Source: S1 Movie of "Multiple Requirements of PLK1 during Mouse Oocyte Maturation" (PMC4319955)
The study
The authors culture mouse oocytes, let them resume meiosis from prophase arrest, and use live confocal imaging, immunostaining and a small-molecule PLK1 inhibitor to ask what PLK1 does during oocyte maturation. Mouse oocytes lack centrioles; acentriolar microtubule organizing centres (MTOCs) build the spindle.

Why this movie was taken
It is part of the basic description of where PLK1 is in live oocytes; no inhibitor treatment is mentioned for it. The oocyte was injected with mRNA for EGFP-PLK1 (green, the kinase itself) and 3mCherry-CENP-C (red, marks kinetochores). Left panel: colour merge. Right panel: EGFP-PLK1 alone in grayscale. Each frame is a maximum intensity z-projection of a subvolume that the microscope kept centred on the chromosomes by tracking, so the whole oocyte is not necessarily in view. The clock (hh:mm:ss) gives time after induction of meiotic resumption and runs from 00:00:00 to 08:21:50 over 34 frames, about 15 min apart on average. Scale bar 10 µm.

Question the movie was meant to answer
Where is PLK1 in the oocyte during meiosis I, and does its location or amount there change over time?

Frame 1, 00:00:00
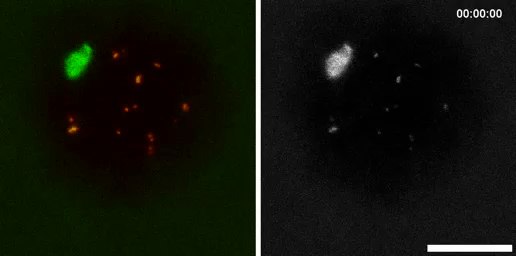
A fully grown mouse oocyte waits in prophase of meiosis I with 20 bivalents, each a pair of recombined homologous chromosomes, inside a large nucleus called the germinal vesicle. When the inhibition that keeps CDK1 low is lifted, CDK1 activates, the nuclear envelope breaks down, and MTOCs, lacking centrioles, fragment and organise a bipolar spindle. Kinetochores attach the bivalents to it until the anaphase-promoting complex (APC/C) triggers homologue separation and polar body extrusion. In other cells PLK1 docks on phosphorylated partners at centrosomes and kinetochores, promoting spindle assembly and helping regulate attachments. The movie asks where PLK1 sits through these steps and whether it redistributes.

The oocyte still appears to be in prophase: the nucleus excludes most EGFP-PLK1, leaving a dark round area over 20 µm wide within faintly labelled cytoplasm, so the envelope is probably intact. PLK1 is already concentrated in one compact body, about 3 by 4 µm, near the nuclear edge, most likely a large perinuclear MTOC, though no MTOC marker confirms this. Weaker, uneven PLK1 also overlaps CENP-C spots scattered through the nucleus, so some kinase reaches kinetochores before breakdown. The dozen or so spots are fewer than the 40 sister-kinetochore pairs, probably because centromeres cluster and some lie outside the imaged volume.

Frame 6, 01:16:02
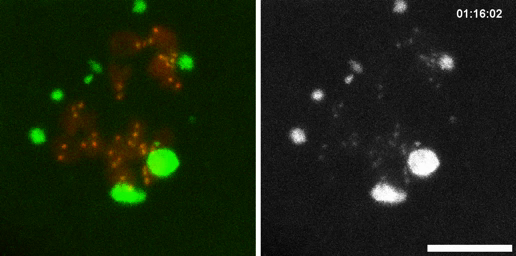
The oocyte dismantles its single large PLK1-rich body as the nuclear envelope becomes leaky. By about 00:30 the body has stretched into a branched ribbon along a nucleus that still excludes PLK1 and whose rim PLK1 faintly outlines. By 00:45 it has separated into pieces, which strengthens its identification as an MTOC. In other mouse oocyte work, PLK1 decondenses MTOCs and dynein anchored at the envelope stretches them into ribbons (PMC4501430); that probably happens here, though neither force nor activity is measured.

PLK1 exclusion has almost gone by 00:45, so the envelope was probably permeabilised between 00:30 and 00:45, although a faint rim persists and a change in depth could contribute. By 01:00 no rim is visible, and MTOC fragments surround the condensing chromosomes. By 01:16 the MTOCs have rounded into discrete bodies of unequal size, the two largest beside the chromosomes, perhaps through partial re-clustering. No bipolar arrangement is evident yet. CENP-C now marks many separate kinetochores and faintly outlines condensed chromosomes. PLK1 remains on the kinetochores, far weaker than on the MTOCs. The MTOCs look brighter, but so do the cytoplasm and CENP-C at the same step, so this is no evidence of further PLK1 recruitment.

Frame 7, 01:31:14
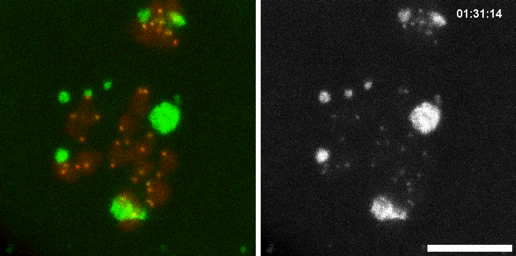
The oocyte is in early prometaphase without spindle poles: its PLK1-rich MTOCs remain separate, and its bivalents are scattered rather than aligned. If size identifies them correctly, the two largest MTOCs have moved from about 6 to 12 µm apart in projection, a change that recentring cannot explain. Microtubule growth and motors probably push or pull them, but microtubules are unlabelled.

The chromosomes are easier to tell apart, with kinetochores at the edges of several. One group lies well away from the rest beside two smaller MTOCs. In other mouse oocyte studies, bivalents individualise around a growing microtubule ball before bipolarity, which may be starting here.

PLK1 persists at both sites, weakly on most kinetochores and more clearly in the group beside the paired MTOCs, perhaps through local recruitment or shallower depth. The largest MTOCs look slightly dimmer and more mottled; PLK1 loss, loosening or changed depth could explain this.

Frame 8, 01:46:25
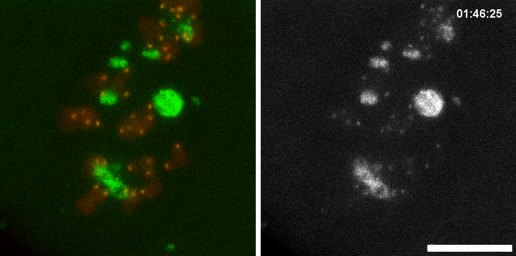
The oocyte is remodelling its MTOCs unevenly while the bivalents gather around them. The second-largest MTOC has stretched from a lump about 4.5 µm long into a mottled band over 6 µm long, and several smaller ones are now oval. The largest stays round at about 3.5 µm, so the loosening I considered for it earlier is not supported. In other mouse oocyte work, the motor KIF11 fragments MTOCs further after envelope breakdown; it may be pulling here, although reshaping by nearby chromosomes or a change in viewing angle could contribute.

Bivalents surround the stretched MTOC, and some nearby kinetochores lie on the side facing it, suggesting early microtubule contacts that cannot be seen directly. The outlying group now lies about 3 µm closer to the largest MTOC in projection, if its MTOC is correctly followed. The two largest MTOCs remain about 11 µm apart, so their separation has paused and no bipolar axis is evident. PLK1 stays with the MTOC material as it deforms and remains weak on kinetochores.

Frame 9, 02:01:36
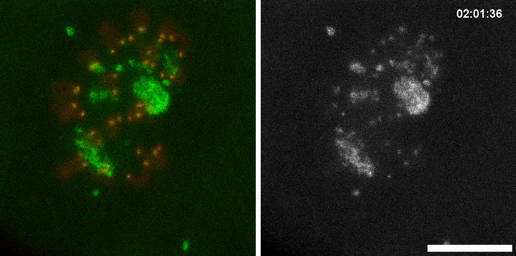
The oocyte is now loosening its largest MTOC too, so the reshaping is only staggered. That body was round and about 3.5 µm across; it is now mottled, dimmer and about 5 µm long. The second-largest remains a band, more granular, and several smaller MTOCs have become faint clusters or strands. This fits KIF11-driven fragmentation, though microtubule forces are unseen. PLK1 spreads with the MTOC material, so the dimming may reflect dispersal rather than loss.

The bivalents have drawn into a more compact, roughly ring-like arrangement, including the group that lay apart. Many around the rim have chromosome arms outward and kinetochores inward. Other mouse oocyte work describes this arrangement around a microtubule ball, before a prometaphase belt, and microtubules probably organise it here. The two largest MTOCs are slightly closer in projection, about 10 µm apart, so no poles are established. Kinetochores keep weak PLK1, slightly easier to see in the formerly outlying group.

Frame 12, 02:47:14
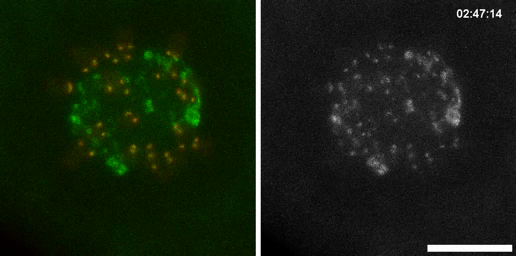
The oocyte has broken up its large MTOCs and spread them over a roughly spherical shell about 15 µm across, probably the surface of a microtubule ball, though microtubules are unlabelled. The largest body opened first, into a crescent by about 02:16; by 02:32 it was a thin arc and the second-largest band had split into clumps. At 02:47 small MTOCs ring the shell, with a few larger clusters. Outward pushing by KIF11 on antiparallel microtubules would explain this. The earlier separation of the two largest bodies therefore did not establish poles.

The bivalents sit around the shell, arms outward and kinetochores along its surface, supporting the ball interpretation; spots over the middle probably lie on its near or far face. PLK1 follows the MTOC fragments and stands out as discrete, often paired kinetochore spots. Above its local background, kinetochore PLK1 relative to CENP-C has risen by about 40% since 01:46, so real recruitment is likely, although CENP-C bleaching could add to the ratio. A PLK1 haze inside the shell is now about 1.6 times as bright as the surrounding cytoplasm, and may be spindle-associated kinase or projected out-of-focus light.

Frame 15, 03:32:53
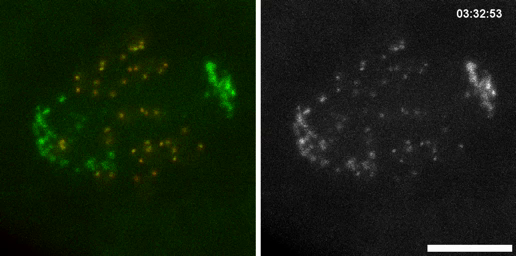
The oocyte has turned its apolar ball into a bipolar spindle. MTOC fragments sorted into two opposing crescents by about 03:02, when the outer MTOC-to-MTOC span was already about 18 µm; the span then grew to about 24 µm, emptying the middle of MTOC material. In other mouse oocyte work, KIF11 slides antiparallel microtubules to drive this elongation and MTOC sorting; it probably acts here, though microtubules remain unlabelled.

The poles mature unevenly. One has condensed into a bright plate about 7 µm long, while the other remains a broad arc of separate fragments, including the cluster that previously lay apart. PLK1 follows the MTOCs to both poles; brightening of the compact one could reflect crowding rather than recruitment.

Bivalents now lie mostly between the poles, with kinetochores spread along about 12 µm of the axis. Because the two kinetochore sets of a stretched bivalent lie several micrometres apart, this spread alone cannot show how far congression has gone. PLK1 on kinetochores was strongest near 03:02 and persists as small spots. The interior haze has largely faded, suggesting that projected MTOC light contributed to it, and no strong spindle-body PLK1 is evident.

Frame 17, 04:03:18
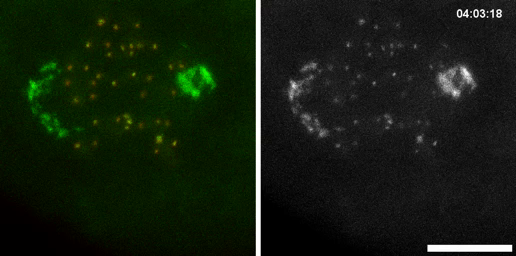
The oocyte is consolidating its spindle poles rather than lengthening the spindle further. The outer MTOC-to-MTOC span has slipped from about 24 to 22 µm in projection, so elongation has stopped, although a tilt in depth could also shorten it.

The compact pole has changed from a plate into a ring about 4.5 µm across, first as a bent band with a separate piece and then nearly closed. MTOC rings are known at mouse oocyte poles, so this one may be tilting into view or rearranging. At the broad pole, small fragments have gathered into fewer, denser clumps, and those trailing along the spindle flank have largely gone, probably sorted poleward by microtubule motors. PLK1 stays with the MTOCs at both poles.

A few kinetochores lie beside the ring-shaped pole, so some bivalents are probably still off the equator; the overall spread of 12–14 µm along the axis is not by itself abnormal for stretched bivalents. PLK1 stays weak on most kinetochores; one brighter focus could mark stronger recruitment or overlapping kinetochores.

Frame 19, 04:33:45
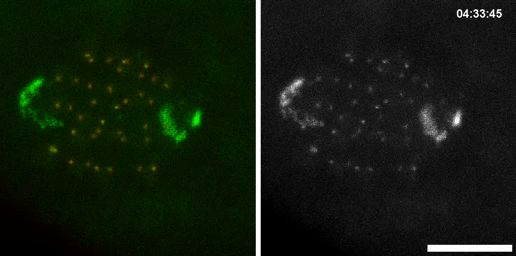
The oocyte is focusing its broad spindle pole while the MTOCs at the compact pole keep rearranging. At the broad pole, scattered MTOC clumps first gathered into two masses and then formed one nearly continuous crescent, narrowing from about 9 to 6 µm across; dynein and other microtubule motors probably gather them. At the compact pole, the ring opened into a U and now appears as a mottled inner band and a brighter, separate outer plate, so nearly closed was not a settled state. Rotation could account for part of both changes. The pole-to-pole span stays near 22 µm, supporting a pause in elongation. The centre of the kinetochore field now lies about 15 µm from the nearest visible cell edge, against about 19 µm at 03:33, so the spindle may have begun to approach the cortex.

Roughly 36 CENP-C spots are resolved, close to the 40 sister-kinetochore pairs expected, over about 12–13 µm of the axis. In a control oocyte of the same study, kinetochores occupy about 12 µm along the axis shortly before anaphase, because stretched bivalents hold them apart; the spread here does not show failed congression. PLK1 remains strong at both poles and weak on kinetochores. The earlier bright kinetochore focus did not persist there, which favours overlap over lasting recruitment.

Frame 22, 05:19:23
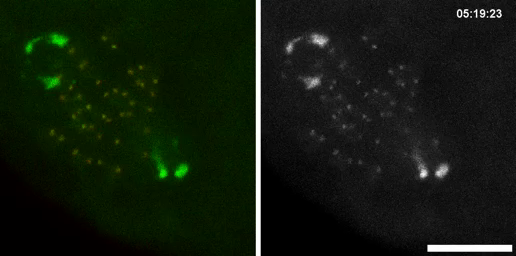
The oocyte is turning its spindle and condensing its pole MTOCs into fewer, denser bodies. The pole-to-pole axis has swung by about 35° in projection, mostly in the last 30 minutes, and now lies nearly parallel to the closest cell edge, visible as the dark boundary. That edge is about 2.5 µm nearer the kinetochores, continuing the slow approach of the previous hour. In other mouse oocyte work, actin moves the spindle toward the cortex; that may be happening, though actin is unlabelled and the oocyte itself could be rotating.

The broad pole's crescent did not hold: its inner arm faded to a lacy patch, then condensed into a bright clump separate from the outer arc, so focusing there is incomplete. At the compact pole, the outer plate rounded up while the inner band thinned to a tail ending in a bright knob. PLK1 follows the MTOC material, so these shifts need not mean recruitment. The outer span is about 24 µm, perhaps through reduced tilt.

Kinetochores, still weakly PLK1-positive, keep roughly the same spread along the axis. Without following bivalents individually, this cannot separate unfinished congression from stretched, aligned bivalents.

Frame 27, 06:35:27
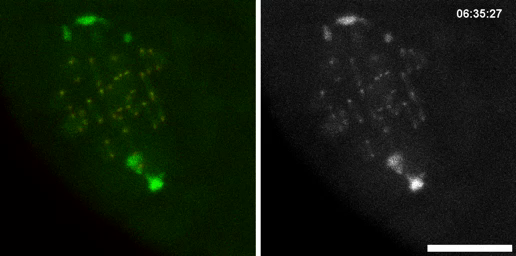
The oocyte is tilting its spindle so that the compact pole leads toward the cortex. After little change until about 05:50, the pole-to-pole axis swung by 25–30°, and that pole now sits about 7 µm from the visible cell edge, compared with 10 to 11 µm before, while the other pole came little closer. This fits early, probably actin-driven, pole-first migration, although rotation of the oocyte could contribute.

The compact pole's two MTOC masses merged by about 05:50, but a second, fainter mass reappeared, vanished and returned, probably crossing the limits of the imaged depth rather than repeatedly forming. At the broad pole, the bright inner clump is no longer recognisable and a small body has appeared on the opposite flank; spindle rolling could explain both. PLK1 remains concentrated on MTOCs without evident net gain.

PLK1 also persists weakly on kinetochores, with faint streaks between some, running roughly along the spindle axis, that could be stretched chromosomes or spindle fibres. Kinetochores still span about 12 µm along the axis, but the field has narrowed across it from about 12 to 10 µm. No homologue separation is evident.

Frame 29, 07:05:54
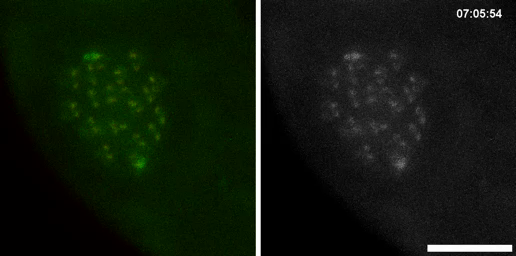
The spindle is probably turning steeply in depth, so that it is now seen more nearly end-on and much of its pole material lies outside the imaged volume. By 06:50 the compact pole had vanished while MTOC bodies from the broad pole, still bright, overlapped the kinetochore field. By 07:05 those inner bodies were gone and only two dim patches about 14 µm apart remained, against about 21 µm before. PLK1 loss from MTOCs or spindle shortening could contribute, but such abrupt, one-sided disappearance with PLK1 kept on kinetochores favours tilting.

The kinetochores now fill a rounded area about 11 by 13 µm, many in close pairs, as a bivalent belt viewed obliquely might appear. CENP-C continues the slow fading seen since about 03:00, probably bleaching, while PLK1 on the same kinetochores has fallen less. A PLK1 haze has appeared between them, about 1.6 times as bright as the cytoplasm against 1.2 at 06:35. It could be spindle-bound kinase, poles lying above and below the imaged volume, or a longer path through a tilted spindle. No two separating sets are evident, though separation along the viewing direction could be hidden. The visible edge has not come clearly closer to the kinetochores, so the earlier approach of the compact pole may partly reflect three-dimensional rotation rather than migration.

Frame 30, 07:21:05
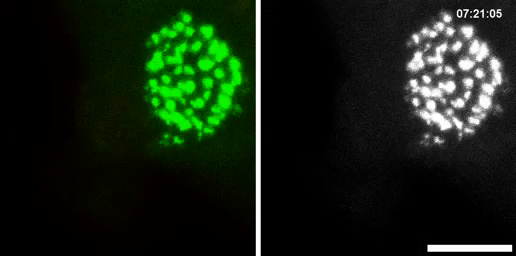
The oocyte has entered anaphase I, with PLK1 loading massively onto the spindle midzone. Within 15 minutes roughly 50 intensely PLK1-positive bodies have appeared, about 1 µm across and partly fused, packed into a disc about 11 by 15 µm. They lack CENP-C foci, so they are not brightened kinetochores. The homologues have begun to part on either side: a faint, out-of-focus CENP-C cloud lies about 10 µm from the disc, and a second CENP-C patch, cut off by the image edge, lies about 11 µm away on the opposite side. This identifies the disc as midzone, most likely overlapping microtubule bundles cut across in a spindle seen obliquely, although the bundles are unlabelled. The cell outline has also changed: the cloud sits in a bulging lobe with a dark notch beside it, so polar body protrusion, and perhaps furrowing, has started.

In other mouse oocyte work, CDK1 inactivation drives both anaphase and this protrusion (PMC6168559), and the bundler PRC1 gathers at the anaphase I midzone (PMC7253481). In human cells, falling CDK1 activity frees PLK1 from earlier partners and lets it accumulate at the midzone (PMC2680336); similar control probably acts here. Even with saturation, the disc's signal exceeds that of the whole earlier spindle severalfold, so kinetochore PLK1 alone cannot supply it; most probably comes from the poles and cytoplasm, although the change in imaged depth prevents a proper balance.

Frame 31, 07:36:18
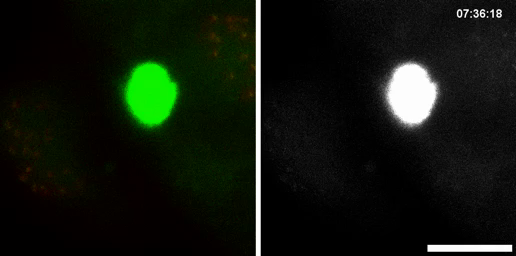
The oocyte is completing homologue separation while cytokinesis pinches the PLK1-rich midzone between the two chromosome sets. Two CENP-C groups, one cut off by the image edge, are now in focus about 26 µm apart in projection, against about 20 µm when first seen apart. PLK1 sits between them, which confirms the anaphase and midzone readings.

The array of bundles has become one saturated body about 6 by 7.5 µm. Saturation and a swing toward side-on view could merge the bundles, but turning a disc 11 by 15 µm across would not shrink both dimensions, so real compaction is likely. The notch has become a dark cleft beside this body, separating the broad oocyte cytoplasm from a fainter lobe around the outer chromosome set. This fits a contractile furrow cutting off the polar body, though actin and membrane are unlabelled.

Kinetochores keep only traces of PLK1: relative to CENP-C, it has fallen to about a third of its 07:05 level. No bright pole MTOCs are visible, though they may lie outside the imaged volume. In human cells, midzone PLK1 recruits ECT2 to activate RhoA and drive furrowing (PMC2680336); here that role is untested.

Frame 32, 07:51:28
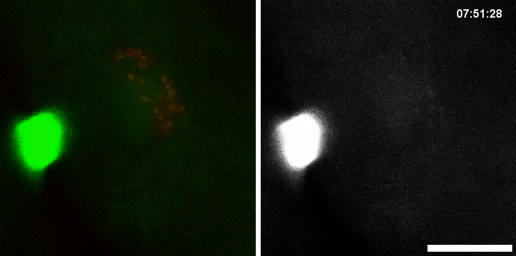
The oocyte is probably far advanced in cytokinesis, with the PLK1-rich midzone now resembling a midbody in the neck between oocyte and polar body. Two dark, cytoplasm-poor notches flank the PLK1 body, where the earlier view showed a cleft on one side; this fits a contractile ring closing around the spindle remnant, though membrane and actin remain unlabelled. The body has become more angular and slightly smaller, about 5.5 by 7 µm, so the rapid compaction has slowed. Because it is saturated, a change in PLK1 amount cannot be judged.

Only one homologue set is now in view, probably the set kept by the oocyte, since broad cytoplasm surrounds it; tracking seems to have recentred on it. Its kinetochores form a curved band about 10 to 11 µm long, roughly perpendicular to the line to the midbody and 14 to 15 µm away, as expected for a separated set. They carry barely detectable PLK1, still low relative to CENP-C. A diffuse PLK1 haze about 7 by 8 µm, roughly 1.6 times as bright as the cytoplasm, lies on the midbody side of the band; remaining anaphase microtubules or the start of a new spindle could hold it. No new pole MTOCs are visible.

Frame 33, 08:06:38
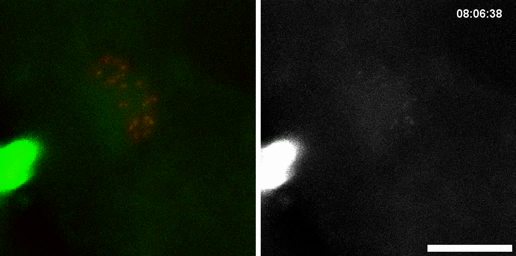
The oocyte is holding PLK1 at the division site while its retained chromosomes begin to rearrange. The midbody-like PLK1 body remains saturated about 15 µm from the kinetochores, with dark, cytoplasm-poor areas still on both sides, so late cytokinesis appears to have changed little. The body is more rounded, but the image edge cuts it, so neither further narrowing nor abscission can be judged.

The kinetochore band still spans about 10 µm but has broken into two looser clusters with ring-like outlines, joined by scattered spots. A new meiosis II spindle may be starting to form around these chromosomes, as CDK1 activity is known to rise again without an intervening interphase; a changed viewing angle could also open the band. A few kinetochores in the cluster nearer the midbody show visible PLK1, but the group average relative to CENP-C has not risen, so general re-recruitment is not supported yet. The PLK1 haze persists on the midbody side at about the same brightness, without distinct MTOCs, so a new spindle is not established.

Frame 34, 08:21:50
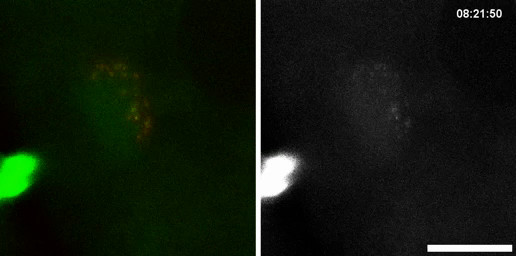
The oocyte is probably starting its meiosis II spindle beside the retained chromosomes, while PLK1 stays concentrated at the old division site. The PLK1 haze has brightened to nearly twice the cytoplasm and forms a clearer oval, about 7 by 11 µm, on the midbody side of the kinetochores, which curve around its rim. This recalls the chromosome-bordered microtubule ball of meiosis I, and in other mouse oocyte work a bipolar meiosis II spindle re-forms quickly after anaphase I (PMC7253481). Microtubules are unlabelled here, no distinct MTOCs appear, and kinase on remaining anaphase microtubules could give the same haze. The ring-like outlines seen earlier did not persist and were probably chance groupings.

PLK1 spots now coincide with kinetochores in both groups, including the one farther from the midbody. Relative to CENP-C, kinetochore PLK1 has roughly doubled in 15 minutes while CENP-C itself dimmed, which shallower depth would not produce, so early re-recruitment is likely, perhaps as CDK1 activity rises again. The spots remain faint.

The midbody-like body remains saturated and about 15 µm away. Its visible part is slightly smaller, but the image edge cuts it, so abscission cannot be judged.

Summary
The oocyte builds a spindle without centrioles by breaking apart and sorting MTOCs, then divides between separated homologues. At 00:00 PLK1 sat in one large perinuclear body, probably an MTOC, and weakly on kinetochores inside the nucleus. That body stretched by 00:30 and was in pieces by 00:45, when the nucleus had almost stopped excluding PLK1, so the envelope probably became leaky between those times. The MTOCs then loosened and by 02:47 lay over a shell, probably a microtubule ball, bordered by bivalents. They sorted into two poles from about 03:02, and the spindle reached about 24 µm by 03:33. Pole MTOCs kept remodelling while the kinetochore field drew from about 19 to 11 µm from the visible cell edge and the spindle turned, probably steeply in depth, by 07:05. At 07:21 PLK1 appeared on a dense array, probably midzone bundles, with faint CENP-C signals parting on either side and a polar body lobe forming. By 07:36 two kinetochore groups lay 26 µm apart with compacted PLK1 between them, confirming anaphase and supporting cytokinesis. The division-site PLK1 persisted to 08:22, while haze and recovering kinetochore signal near the retained chromosomes suggested, without proving, a meiosis II spindle. Microtubules and motor activity were not seen.

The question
The movie answers location clearly and amount only partly. PLK1 is concentrated on MTOC-like bodies from 00:00 and follows them to both poles (02:01, 04:33). It is also on kinetochores, weakly, from prophase until about 07:05; relative to CENP-C it rises during prometaphase, between about 01:46 and 03:02. Its later relative rise may only reflect CENP-C bleaching. At 07:21 it appears abruptly and massively at a probable midzone, lying between separating kinetochores, and remains there as a midbody-like body. This signal far exceeds what kinetochores carried, so other pools must contribute. Kinetochore PLK1 relative to CENP-C then falls to about a third, and roughly doubles again between 08:06 and 08:22. Strong midzone accumulation is convincing, but saturation, compaction, changing depth and tilt prevent measurement of absolute amounts. Pole loss at anaphase is unresolved because poles may lie outside the imaged volume. PLK1's function is untested.

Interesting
1. Kinetochores carry PLK1 while the nucleus still excludes most of it. This could mean early loading of a small nuclear pool. I am fairly confident of the overlap, less of its timing relative to CDK1 activation. Staining endogenous PLK1 in arrested oocytes, with and without CDK1 inhibition, would test it.

2. The poles mature unevenly: one MTOC group condensed by 03:33 while the other stayed fragmented, and both kept remodelling. Unequal inheritance of the original MTOC could cause this. The asymmetry is clear, but later shape changes may be rotation. Whole-spindle imaging of pericentrin and microtubules, with photoconverted MTOCs, would test it.

3. The probable midzone first appears as roughly 50 separate bodies, then compacts within 15 minutes. Each may be a microtubule bundle, perhaps formed between separating chromosomes. I am confident of the array and its place between the chromosome sets, moderately of what each body is. Faster, unsaturated imaging with PRC1 and tubulin, plus PRC1 depletion or PLK1 inhibition timed to anaphase, would test this.

